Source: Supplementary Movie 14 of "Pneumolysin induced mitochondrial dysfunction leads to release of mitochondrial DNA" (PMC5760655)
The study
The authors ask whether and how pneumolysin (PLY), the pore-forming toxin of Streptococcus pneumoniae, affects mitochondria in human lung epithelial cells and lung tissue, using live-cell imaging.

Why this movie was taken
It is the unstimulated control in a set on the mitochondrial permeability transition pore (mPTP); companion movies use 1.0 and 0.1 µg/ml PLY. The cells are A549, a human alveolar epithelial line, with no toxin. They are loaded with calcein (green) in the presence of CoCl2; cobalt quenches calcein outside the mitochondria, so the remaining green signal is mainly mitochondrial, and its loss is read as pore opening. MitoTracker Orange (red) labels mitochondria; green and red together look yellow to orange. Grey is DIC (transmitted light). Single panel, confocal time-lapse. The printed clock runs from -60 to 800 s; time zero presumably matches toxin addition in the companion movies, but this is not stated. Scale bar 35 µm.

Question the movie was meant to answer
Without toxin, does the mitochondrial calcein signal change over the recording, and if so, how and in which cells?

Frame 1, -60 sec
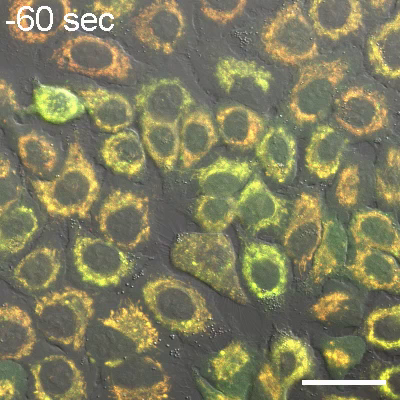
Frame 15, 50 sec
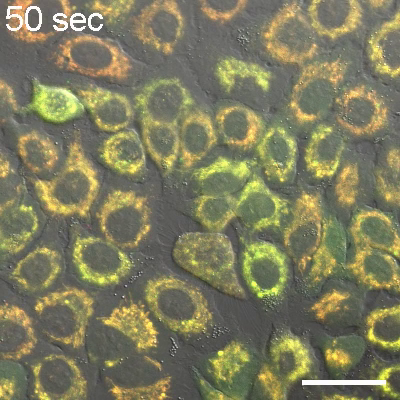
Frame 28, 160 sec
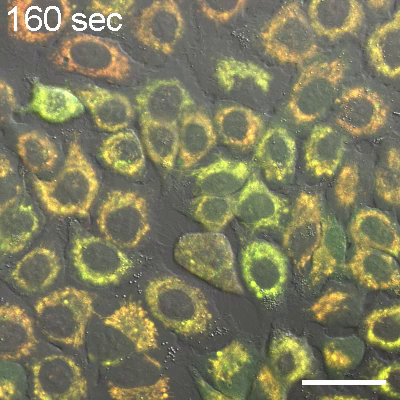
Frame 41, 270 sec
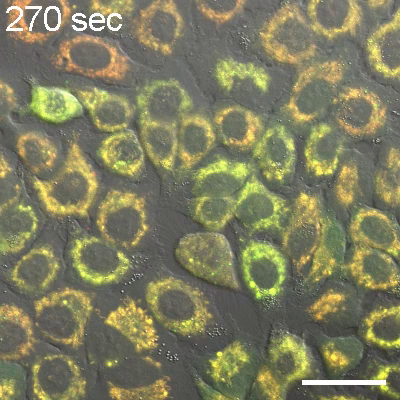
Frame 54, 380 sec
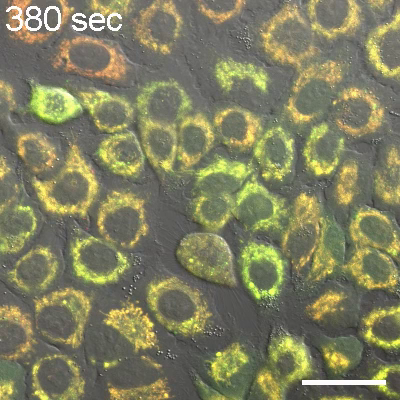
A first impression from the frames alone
One unstimulated cell rounds up with its mitochondria already dispersed and no calcein loss. Frames show: this cell starts with dim, scattered calcein/MitoTracker puncta instead of a perinuclear ring, and with no clear nuclear outline. It then contracts smoothly from an angular shape to a teardrop, an oval and a nearly round body, without blebs. Fine straight lines are visible on the ground it vacates. From about frame 58 a darker centre with coarse streaks is visible. Established: cells entering mitosis round up over minutes, leave retraction fibres and disperse their mitochondria; detaching cells can also round up. Inference: dispersal before rounding, the smooth margin and the retained matrix dye favour mitotic entry over death or permeability transition. The focal step at frame 58 confounds when the darker centre appeared, and condensed chromosomes are not established. If mitotic, the cell would show large shape and mitochondrial remodelling with the pore closed, a useful internal control for the toxin movies.

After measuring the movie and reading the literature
A control cell rounds up, probably to divide
In a toxin-free control movie, one lung epithelial cell with spread-out mitochondria smoothly pulls in and rounds up over 14 minutes, most likely because it is starting to divide (not tested with a DNA dye), while its mitochondrial dye holds up as well as in the rest of the field.

One cell in the toxin-free movie really does round up. Its outline shrinks from 547 to 319 µm² and circularity rises from 0.69 to 0.91 over 14 minutes. The edge stays smooth and fine straight fibres cross the ground it leaves; some lie outside the cell in the first frames, so retraction began earlier. There is no area jump at the focus step of frame 58.

The mitochondria are spread before most of the rounding. The centre is partly filled with signal at frame 1 (ratio 0.57; four neighbours 0.10-0.30). Later it darkens to about 0.4. Part of that is the focus step, but the fall had begun by frame 53. I could not resolve chromosomes.

The tests that would settle the cause could not be run: no DNA dye, no death marker, no division, and fibre tips are not resolved. Mitotic entry is still the best reading, at about 80%. A Movie 13 cell gives a parallel: a dark nuclear hole fills by frame 25 and the cell then contracts. That cell was toxin-exposed, and one Movie 10 cell becomes raised under toxin too, so the parallel is weak support. No rounding cell was noticed in the two other unstimulated movies opened. Detachment rounding looks very similar in published work, and the later clearing of the centre would also fit an intact nucleus.

Calcein is not lost beyond the field: green 1.09 in a fixed disc, field 0.99. Against 225 overlapping discs the target lies inside the ordinary spread. The same measure finds real loss, 0.10 and 0.59, in toxin movies. In-plane summed green does fall, to 0.64, with area. So a closed pore is compatible and unproven: one plane, one cell, display-scaled colour. The displayed field also lacks the decline to roughly 0.7 plotted in Fig. 3E.

The rounded Movie 12 cell lost calcein early, but the Movie 13 cell did not, so nothing general follows about rounded cells and toxin.

The paper averages about 250 cells and the passages read mention no rounding control cell. Mitotic rounding with fibres and working mitochondria in early mitosis are known. What remains new is one calcein/cobalt example, with an expected outcome. Its use is practical: field averages in this assay can include a probably dividing cell. Repeating with a live DNA dye for one to two hours would decide it.

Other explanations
1) Interphase rounding by partial detachment, about 14%. For: a very similar path over about 15 min with fibres (PMC10165398); an intact nucleus under a layer of mitochondria could explain the partly filled, later clearing centre. Against: spontaneous and isolated among attached neighbours. The deciding test in that paper, fibre tips fixed (mitosis) or slipping (detachment), could not be run because the tips are not resolved.
2) Early death or stress, about 5%. Against: smooth edge, no blebs, no dye loss beyond the field. No death marker in this movie.
3) Focus drift as the cause of the shape change, about 1%: no area step at frame 58. For the dark centre, focus is a partial cause.
4) Bleaching or display scaling hiding an absolute calcein loss: cannot be excluded. Fig. 3E control falls to roughly 0.7 by 800 s, whereas the displayed field stays at 0.99.

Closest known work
Nearest, opened in passages: PMC10165398. HeLa cells round over about 15 min in mitosis or after Accutase, with falling area and aspect ratio and retraction fibres. Same: time scale, shape, fibres. Differs: HeLa, no mitochondrial dyes.
PMC7536222 (opened, passages): mitochondria hyperpolarise from prophase to the metaphase-anaphase transition in L1210 cells; fragmentation in adherent cells noted. Differs: potential, suspension cells.
PMC8595210 (opened, passages): review of mitochondrial fission and redistribution in mitosis.
PMC4538849 (opened, passages): Miro/Cenp-F redistribution, mainly late mitosis.
PMC9106588 (abstract only): adhesion disassembly, rounding and retraction fibres at mitotic entry.
What is left as new: only the calcein/cobalt readout in a presumably mitotic A549 cell, n = 1. Two searches showed no matching title or abstract opening; that is a limited search.

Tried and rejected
A first watershed mask leaked into neighbours and was replaced. Averaged DIC gave texture but no resolvable chromosomes; paired bars in a Movie 8 nucleus looked like chromosomes but stay still inside an intact outline, so DIC texture is not proof. The dark-disc finder left the nucleus in Movie 13 by frame 30 and again later; those ratios are not used. For the ring cell it settled off the nucleus in some frames, so that reference (0.19-0.40) is weak. Summed calcein was rejected as a pore readout because thickness is unknown. The idea that rounded cells lose calcein early failed in Movie 13.

